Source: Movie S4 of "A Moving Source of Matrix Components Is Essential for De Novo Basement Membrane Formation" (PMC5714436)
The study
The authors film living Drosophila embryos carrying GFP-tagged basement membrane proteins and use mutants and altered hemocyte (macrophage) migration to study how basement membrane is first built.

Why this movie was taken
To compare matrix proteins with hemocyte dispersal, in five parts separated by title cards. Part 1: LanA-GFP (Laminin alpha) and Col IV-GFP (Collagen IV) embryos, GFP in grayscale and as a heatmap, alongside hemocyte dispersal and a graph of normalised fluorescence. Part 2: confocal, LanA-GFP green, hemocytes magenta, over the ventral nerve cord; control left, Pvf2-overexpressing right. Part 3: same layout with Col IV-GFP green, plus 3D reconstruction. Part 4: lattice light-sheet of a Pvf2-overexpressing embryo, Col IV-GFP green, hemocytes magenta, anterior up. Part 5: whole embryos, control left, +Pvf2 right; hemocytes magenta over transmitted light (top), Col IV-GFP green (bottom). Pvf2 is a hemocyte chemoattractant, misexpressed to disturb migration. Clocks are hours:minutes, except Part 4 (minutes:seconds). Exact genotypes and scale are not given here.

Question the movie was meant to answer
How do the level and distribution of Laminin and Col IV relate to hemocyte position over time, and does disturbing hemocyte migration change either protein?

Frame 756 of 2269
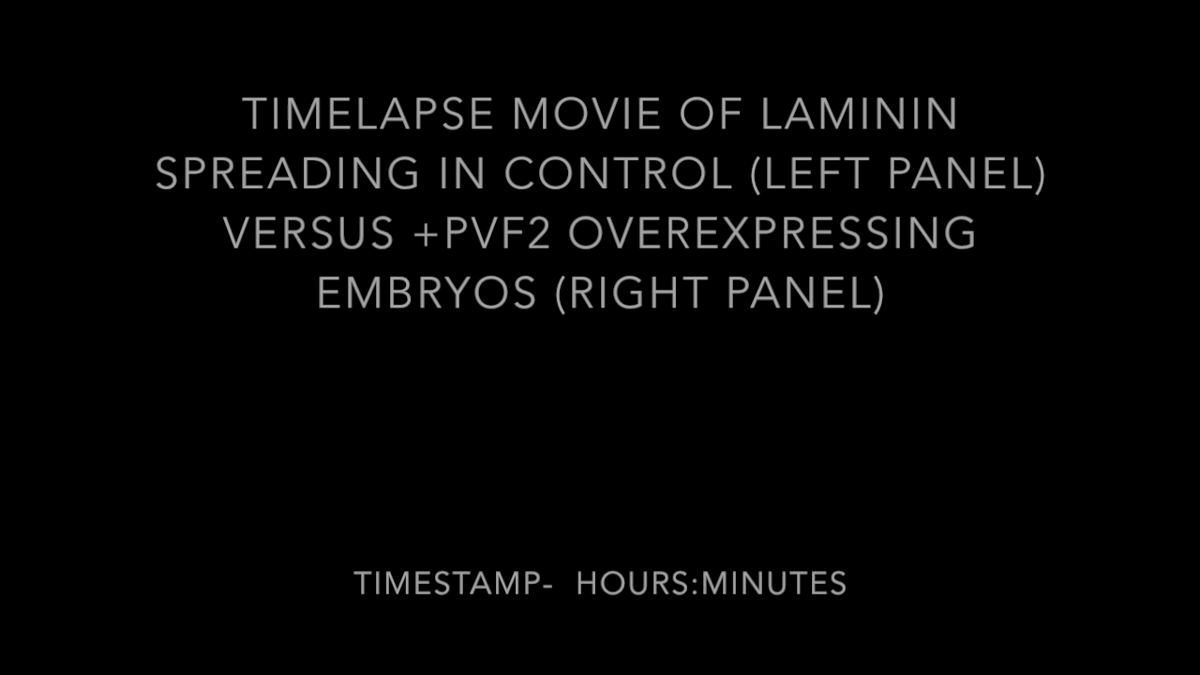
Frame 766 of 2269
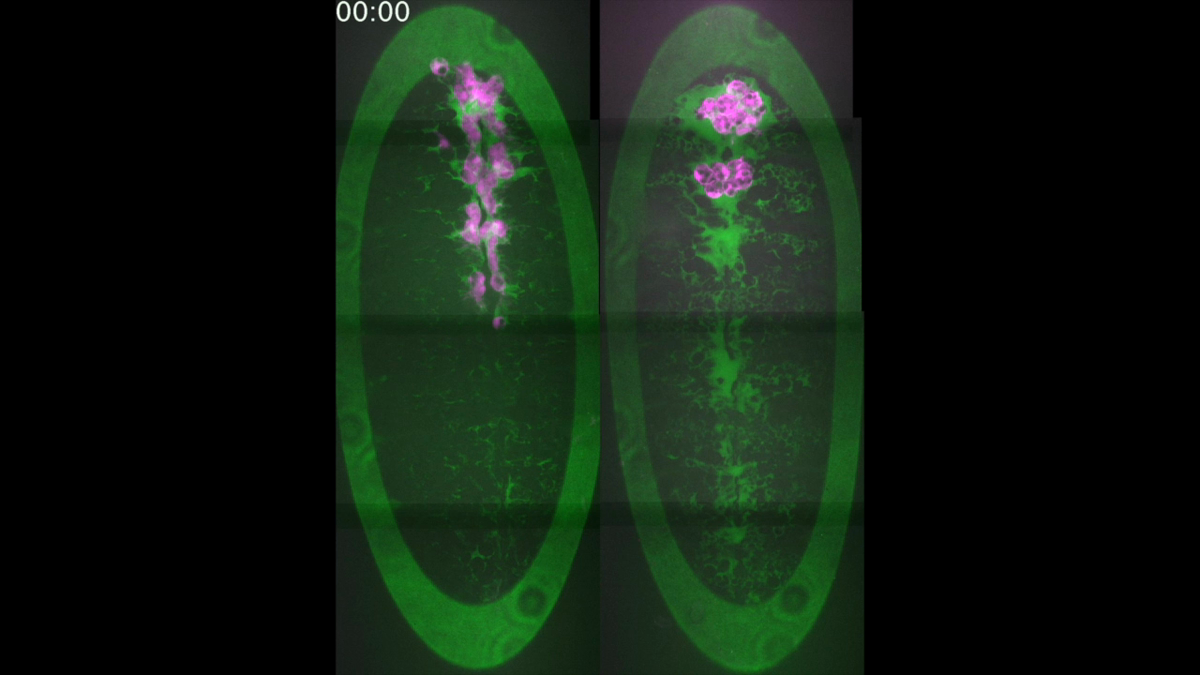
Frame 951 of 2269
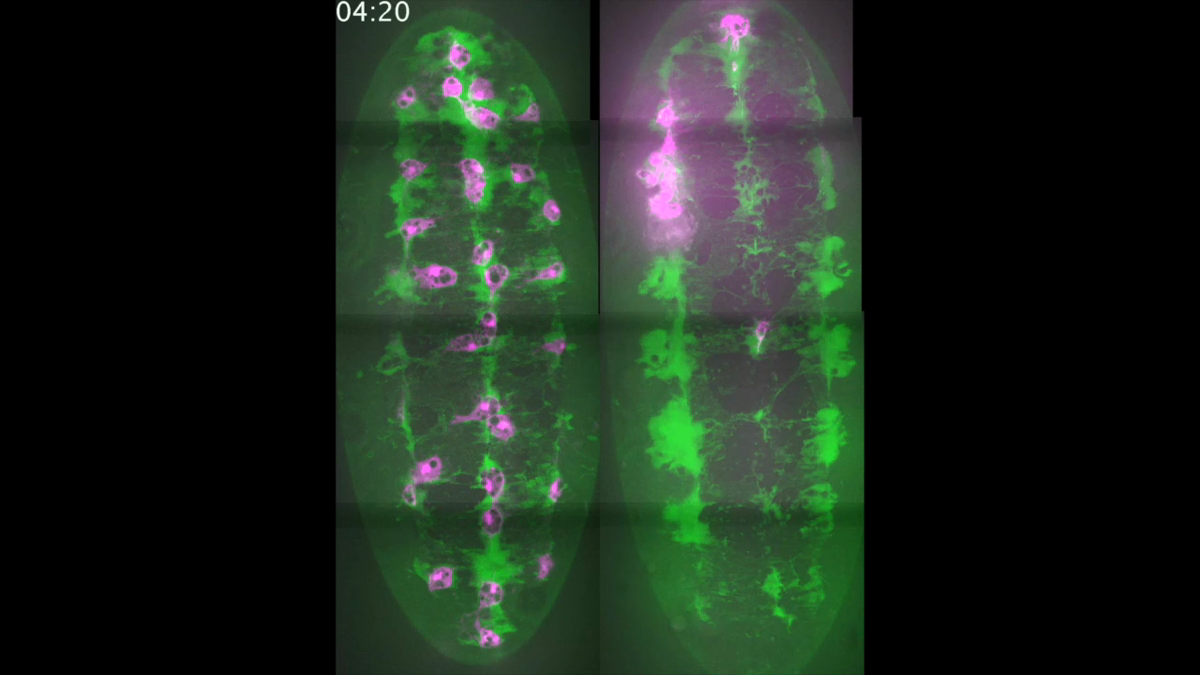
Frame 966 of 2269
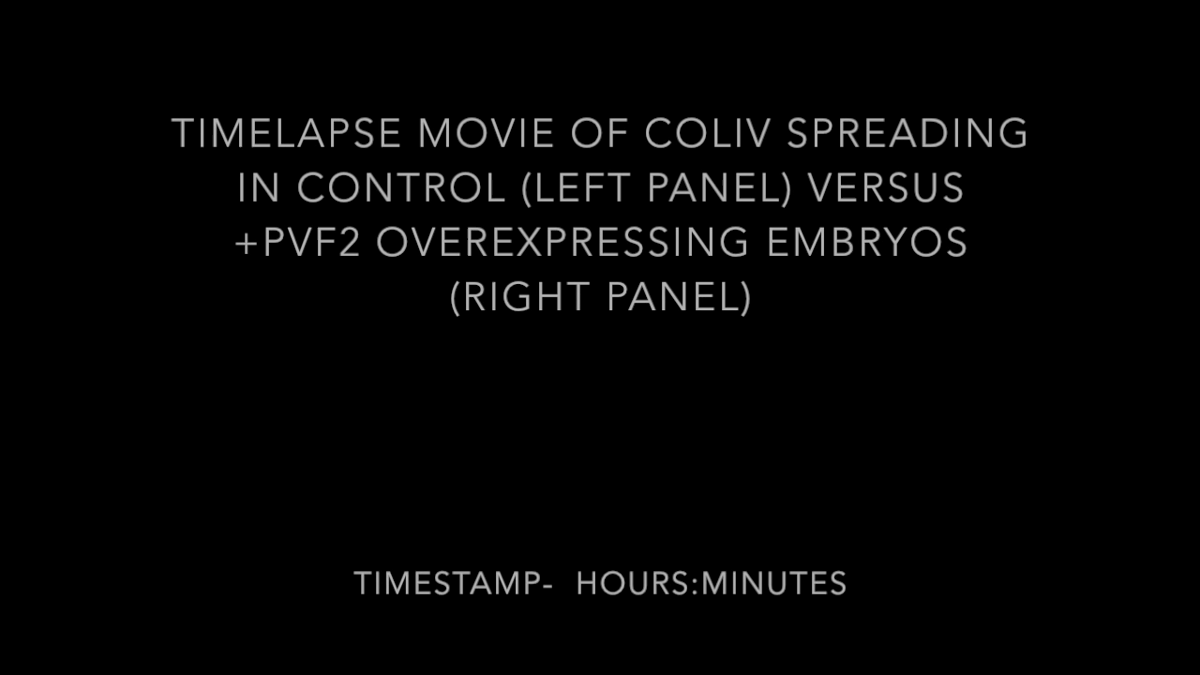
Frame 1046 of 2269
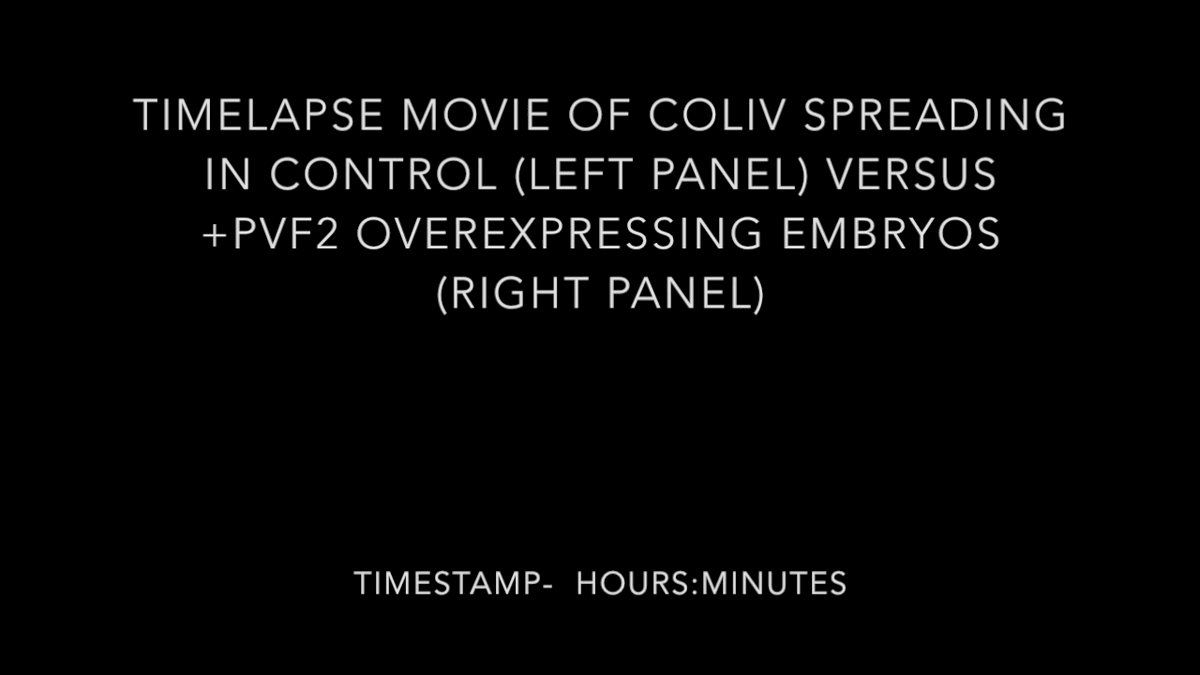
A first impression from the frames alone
Laminin pools in oversized, repeated lateral masses where hemocytes are scarce. Seen: without many nearby hemocytes, LanA does more than persist. From 02:10 to 04:20 it builds into broad, repeated lateral masses larger than any in the control, while midline LanA thins. A lost source should give less Laminin, not large pools. Inference: dispersed hemocytes may normally take up, redistribute or compact Laminin, or the missing Collagen IV may normally convert loose Laminin into thin sheets. The repeated spacing suggests filling of segmental spaces that hemocytes would normally occupy. One embryo, and its stage may differ from the control.

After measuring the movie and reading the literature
Unused Laminin fills side channels without macrophages
In one fly embryo whose macrophages were held in the head, Laminin filled lobed spaces along both sides of the nerve cord sooner and more than in its one control, but such spaces also fill in a normal older embryo, so age difference and ordinary fluid filling may explain much of it.

One Pvf2 embryo is compared with one control, and the tests that would settle the cause (replicates matched for stage, whole-stack sums, FRAP in the lobes) cannot be run here.

What is seen is clear. When macrophages (hemocytes) are lured to the head, Laminin gathers in two rows of broad lobes beside the nerve cord. Behind the clump, lateral bright area is 22026 px against 3744 px at frame 933, higher than control in 10 of 10 blocks of the one embryo. Midline signal falls from 33.7 to about 18 in Pvf2 and stays above 40 in the control. It is not clipping. Lobes repeat only roughly, and Pvf2 area falls to 17391 px by frame 949.

Why it looks surprising is weaker. Hemocytes supply only about 30% of Laminin, mostly late, so losing them should not starve this stage. Laminin also diffuses: it matches secreted GFP around hemocytes, partly recovers after bleaching, and is described as filling the hemocoel, the embryo's fluid space. In one Pvf2 embryo, Collagen IV later fills a lobed strip along the same edge, which the authors call lateral hemocoel. I infer, but have not tested, that the Laminin masses are fluid.

The reader's own refuting test is partly met. The stage 16 control in Fig S3A has thick lateral Laminin and a thin midline; hemocyte-less embryos have lateral masses too, not clearly larger. The Pvf2 embryo is also ahead of its control, by about 50 minutes on midline Laminin. Lag matching leaves a 3.9- to 4.7-fold excess at 50 minutes, 1.4- to 1.9-fold at 100 minutes, and none at about 2 hours. Against age alone, lateral area grows from 500 to 4000 px in about 33 minutes, against 83 in control. Depth or tilt in ~10 um projections could still contribute.

Of the causes, loss of Collagen IV is unlikely, since Laminin is unaffected in Col IV mutants. Uptake by hemocytes gains no support from srpAS, though lost production could hide it. A shift of unincorporated Laminin into the side spaces fits the report that sheets stop extending, but is inference.

Figs 3A and 3C show the masses without comment; Fig 4 does not address them. The nearest outside result is soluble Collagen IV in the hemocoel when its network cannot assemble. What is left as new is a measured excess in one embryo. Stage-matched Pvf2, srpAS and control embryos with inert secreted GFP would separate wider channels from more Laminin.

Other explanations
1. Age difference alone (~25%). For: Pvf2 is ahead at 00:00; a lag of 84-92 frames (~2 h) gives 0.4-1.3x; S3A stage 16 control looks similar. Against: growth 500-4000 px takes 33 vs 83 min; midline and background suggest 50-100 min, not 2 h.
2. Hemocytes normally take up or compact Laminin (~8%). For: pools sit where hemocytes are scarce. Against: srpAS panels in S3A show no clearly larger masses than control (by eye, one image per stage), and srpAS LanA is equal or slightly higher early and ~30% lower late (Fig 1C). Lost hemocyte production could mask uptake.
3. Hemocytes normally occupy or reshape the channels (~12%). For: they sit laterally in control. Against: the paper says hemocytes open spaces (Fig 2D). No width marker.
4. Missing Col IV leaves Laminin loose (~3%). Against: LanA level and incorporation unaffected in Col IV mutants (Fig 1D,E); Pvf2 raises total Col IV (Fig S3B). It remains locally sparse posteriorly.
5. Projection depth, tilt or gain (~15% as contributor). ~10 um maximum projections. Gain alone fails: midline falls as lateral rises.
6. Pvf2 acting directly on tissue (~5%). Driver e22c is broad; no LanA level in Pvf2 found.
Likelihoods overlap, since several can act together.

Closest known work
Nearest: PMC5714436 (opened; source): same images; soluble Laminin fills the hemocoel, the sheet fails in Pvf2 and srpAS, lateral LanA masses visible in the stage 16 control. Left as new: only the measured lateral excess and faster growth in 1 Pvf2 embryo, which the authors do not mention. PMC10390342 (opened by passages; 2023): a Col IV mutant that cannot assemble accumulates as soluble Col IV in the hemocoel; analogous, but Col IV. PMC5695906 (opened by passages; 2017): hemocytes deposit laminin trails, Rab8DN gives higher, more uniform laminin outside hemocytes; no lateral pools without hemocytes in passages read. PMC7428013 (opened by passages): macrophage dispersal defects; no Laminin pools in passages read. Evans 2010 (macrophage migration and cord development) was not found in the open part and not read.

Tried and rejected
Saturation or clipping (rejected). Stitching seams: dark bands are described in Methods and do not make the lobes. Magenta bleed: anterior haze is present, so posterior only, magenta excluded. Strict segmental repeat: spacing too irregular. Missing-Col IV cause: Fig 1D,E argues against it. Early control lateral area: rim-contaminated. Mass stability cannot separate fluid in a fixed space from bound Laminin. Loss of a source as a puzzle: hemocytes supply ~30% of LanA, mostly late. Fixed-lag age alone: parity at 84-92 frames, but growth rates differ, so neither accepted nor excluded.

